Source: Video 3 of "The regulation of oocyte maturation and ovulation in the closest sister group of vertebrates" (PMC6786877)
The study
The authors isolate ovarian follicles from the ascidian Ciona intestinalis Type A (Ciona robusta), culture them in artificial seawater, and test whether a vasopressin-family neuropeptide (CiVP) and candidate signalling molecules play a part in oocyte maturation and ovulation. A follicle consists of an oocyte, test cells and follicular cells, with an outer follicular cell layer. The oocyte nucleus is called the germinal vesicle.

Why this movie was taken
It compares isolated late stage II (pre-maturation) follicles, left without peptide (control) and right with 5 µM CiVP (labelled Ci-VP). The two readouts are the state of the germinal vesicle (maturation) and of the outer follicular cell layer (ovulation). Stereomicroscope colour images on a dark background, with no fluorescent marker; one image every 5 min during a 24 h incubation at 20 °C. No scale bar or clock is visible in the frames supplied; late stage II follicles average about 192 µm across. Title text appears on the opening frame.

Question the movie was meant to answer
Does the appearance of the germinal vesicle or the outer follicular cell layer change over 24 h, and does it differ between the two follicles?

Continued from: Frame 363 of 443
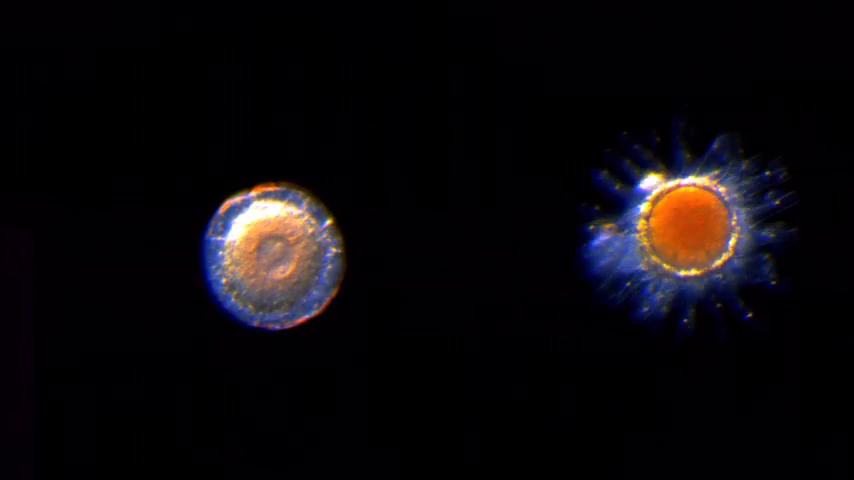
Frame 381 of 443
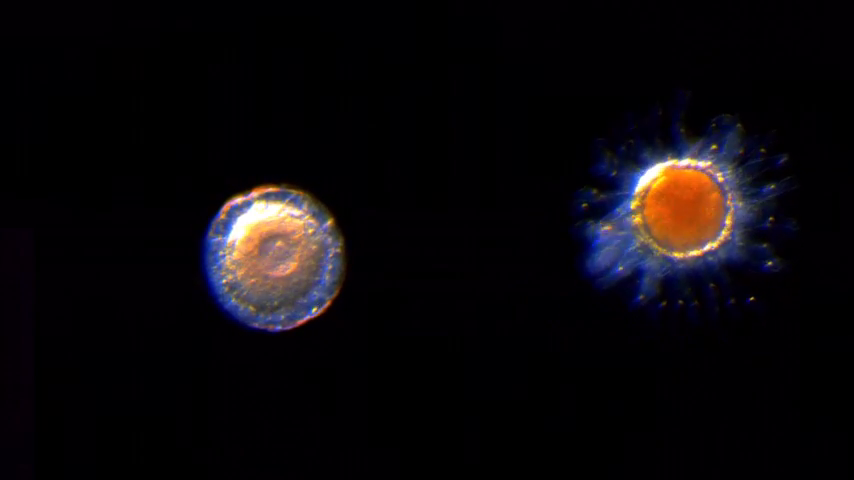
The ovulated oocyte holds its spawned form while its follicular crown is nearly finished. Over 18 frames, about 1.5 h at one image each, the crown's overall span grows by only a few percent. On the side away from the fragment, the ray shafts fade while their tip granules stay as a scattered outer row, reaching only slightly farther from the oocyte. The cells may be becoming clearer as vacuoles fill with fluid, with denser contents left at the tips, but tilt or focus could also dim the shafts.

The egg drifts gradually over the stationary fragment, whose bright signal merges with the envelope into a crescent. This again fits passive movement, though oblique light also brightens that arc, as it does on the control oocyte. The translucent patch of probable outer layer stays close to its old place beside the crown. The perivitelline gap becomes uneven, narrower near the crescent and clearer opposite, probably because the oocyte shifts within its envelope or the egg tilts.

The control keeps its germinal vesicle rim, and its raised margin has not opened, so it remains arrested and unovulated.

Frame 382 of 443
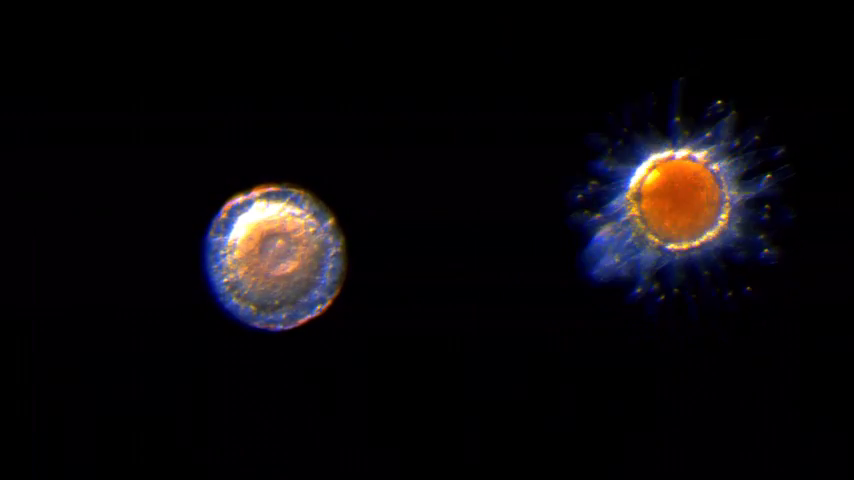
The ovulated oocyte and its crown are carried a short way and tilted slightly, with no new developmental step, over this single interval (about 5 min at one image each). Most tip granules on the follicular cells shift with the oocyte, a little farther on one flank, and the crown's span is essentially unchanged. That fits passive movement with slight rotation, not further cell elongation.

A thin dark gap now separates the oocyte from the bright crescent, where they almost met before. The oocyte has probably moved within its perivitelline space, or the tilt exposes space already present; the change is too small to indicate shrinkage. The broad crescent moves with the envelope, as oblique light on it would. Its brightest spot, however, shifts along the rim toward the fixed position of the old fragment, so the egg probably now lies partly over that fragment.

The control still has a rimmed germinal vesicle inside a closed outer layer, so it remains in prophase arrest.

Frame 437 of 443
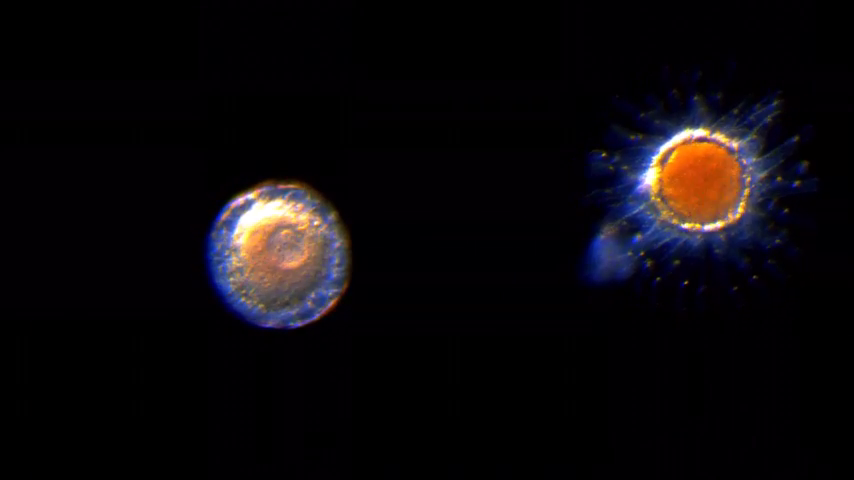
The ovulated oocyte has reached a stable end state, holding its spawned form for about 4.6 h at one image each. It stays round and uncleaved inside a clear perivitelline gap. This fits an unfertilized ascidian egg waiting at metaphase I, although the spindle cannot be seen. The follicular crown gains no span, so its elongation has probably ended.

The translucent patch beside the crown becomes a smooth, compact lobe, more clearly separate from about frame 419, as the egg drifts away from it. It has kept nearly the same place since the outer layer burst, so it is most likely that layer, collapsed and left behind, although shed follicular cells could be included. The brightest part of the crescent moves along the rim as the egg shifts and emerges at its edge near the fragment's old position. The fragment has therefore probably stayed put under or beside the egg, while oblique light accounts for the steady broader arc.

The control's germinal vesicle moves farther off-centre but keeps its rim. Granules on the oocyte surface shift the same way, so rotation of the oocyte or follicle is more likely than nuclear migration. The control follicle has also widened slowly, by about 5% since roughly frame 230, without opening. It has neither matured nor ovulated near the end of the incubation, whereas the CiVP-treated follicle has done both.

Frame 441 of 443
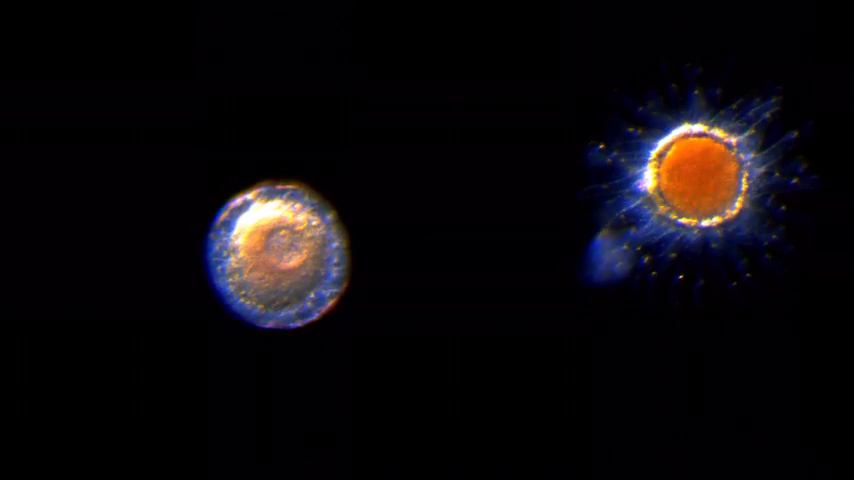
The ovulated egg remains in its stable end state, with no new step in meiosis or follicular cell change. It holds nearly still, then shifts slightly in the last two steps. Its follicular tip granules and presumed test-cell ring move with it, while the translucent lobe stays in place, as expected if it is the outer follicular layer left behind. The perivitelline gap looks a little more even, but such a small change fits tilt or movement of the oocyte within its envelope better than shrinkage.

The control's germinal vesicle rim softens slightly near the end, yet most of the ring can still be traced and the outer layer stays closed. A brief loss of contrast is not germinal vesicle breakdown, so the control is still best read as arrested in prophase I. The contrast between the follicles therefore stands: only the one given CiVP has matured and ovulated, though one pair cannot show how consistent the response is.

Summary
The follicle holds its oocyte in prophase I until signalling triggers two separable steps: meiotic resumption and escape from the outer follicular layer. The first image is held to about frame 174, then fades into the running series, so times assume one 5 min image per frame after that. About 2 h into the running incubation the CiVP-treated oocyte lost its germinal vesicle over roughly 30–50 min and became angular, then wedge-shaped. Its outer layer began opening around frame 286, about 7 h later, and it was freed between frames 308 and 309, about 11 h in. The outer layer probably collapsed into the small translucent body that stayed at the rupture site. The inner follicular cells lengthened into a radiating crown, mostly by about frame 351 and slightly until about 381, and the egg stayed uncleaved to the end. The control kept its germinal vesicle and closed layer for the roughly 22 h visible. Other work links CiVP, whose receptor gene is expressed in oocytes (PMC8149874), through ERK to maturation-promoting factor for maturation and a metalloproteinase for ovulation (PMC8936170); neither is visible here.

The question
Yes, both structures changed, and only in the CiVP-treated follicle. Both follicles start rimmed and enclosed (frame 1). By frames 212–213 the treated germinal vesicle has gone while its outer layer remains closed. That layer is visibly broken by about frame 293 and the oocyte is free at 309. The control is still enclosed at frame 441, with its nuclear rim softer but mostly traceable. The movie clearly answers the question for this pair. It only partly supports CiVP as the cause: there is one follicle per condition, the treated one carried an attached fragment, and no inactive peptide or receptor block is shown. Exact times from peptide addition remain uncertain.

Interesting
First, the treated oocyte's wedge pointed toward the later rupture site hours beforehand (frames 268–308), with little change in its projected area. Stage III follicles without CiVP in the study's other movies also become pointed before rupture, so the shape is not peculiar to the peptide. The exit may be set early by local weakening or uneven squeezing. Confidence is moderate. Mapping wedge direction in many follicles, with in situ protease imaging and myosin inhibition, would test it.

Second, the inner follicular cells kept lengthening for hours after release (clearly over frames 309–351), with granules near many tips. This suggests swelling or cytoskeletal extension, not only recoil. Confidence is high for lengthening, low for mechanism. Actin, microtubule and ion-transport inhibitors, osmotic shifts and vacuole dyes could separate these, as could mechanically removing the outer layer without CiVP.

Third, both follicles widened slowly by a similar 2.5–3% in the hours before the treated one opened (frames 230–284), and the control reached about 5% by the end without opening. Swelling alone is therefore probably not enough; the layer must also weaken. Confidence is moderate, from one pair. Changing osmolarity with and without a metalloproteinase inhibitor would test it. The control nucleus also moved off-centre after about frame 350, but surface granules moved with it, so rotation is more likely than nuclear migration.

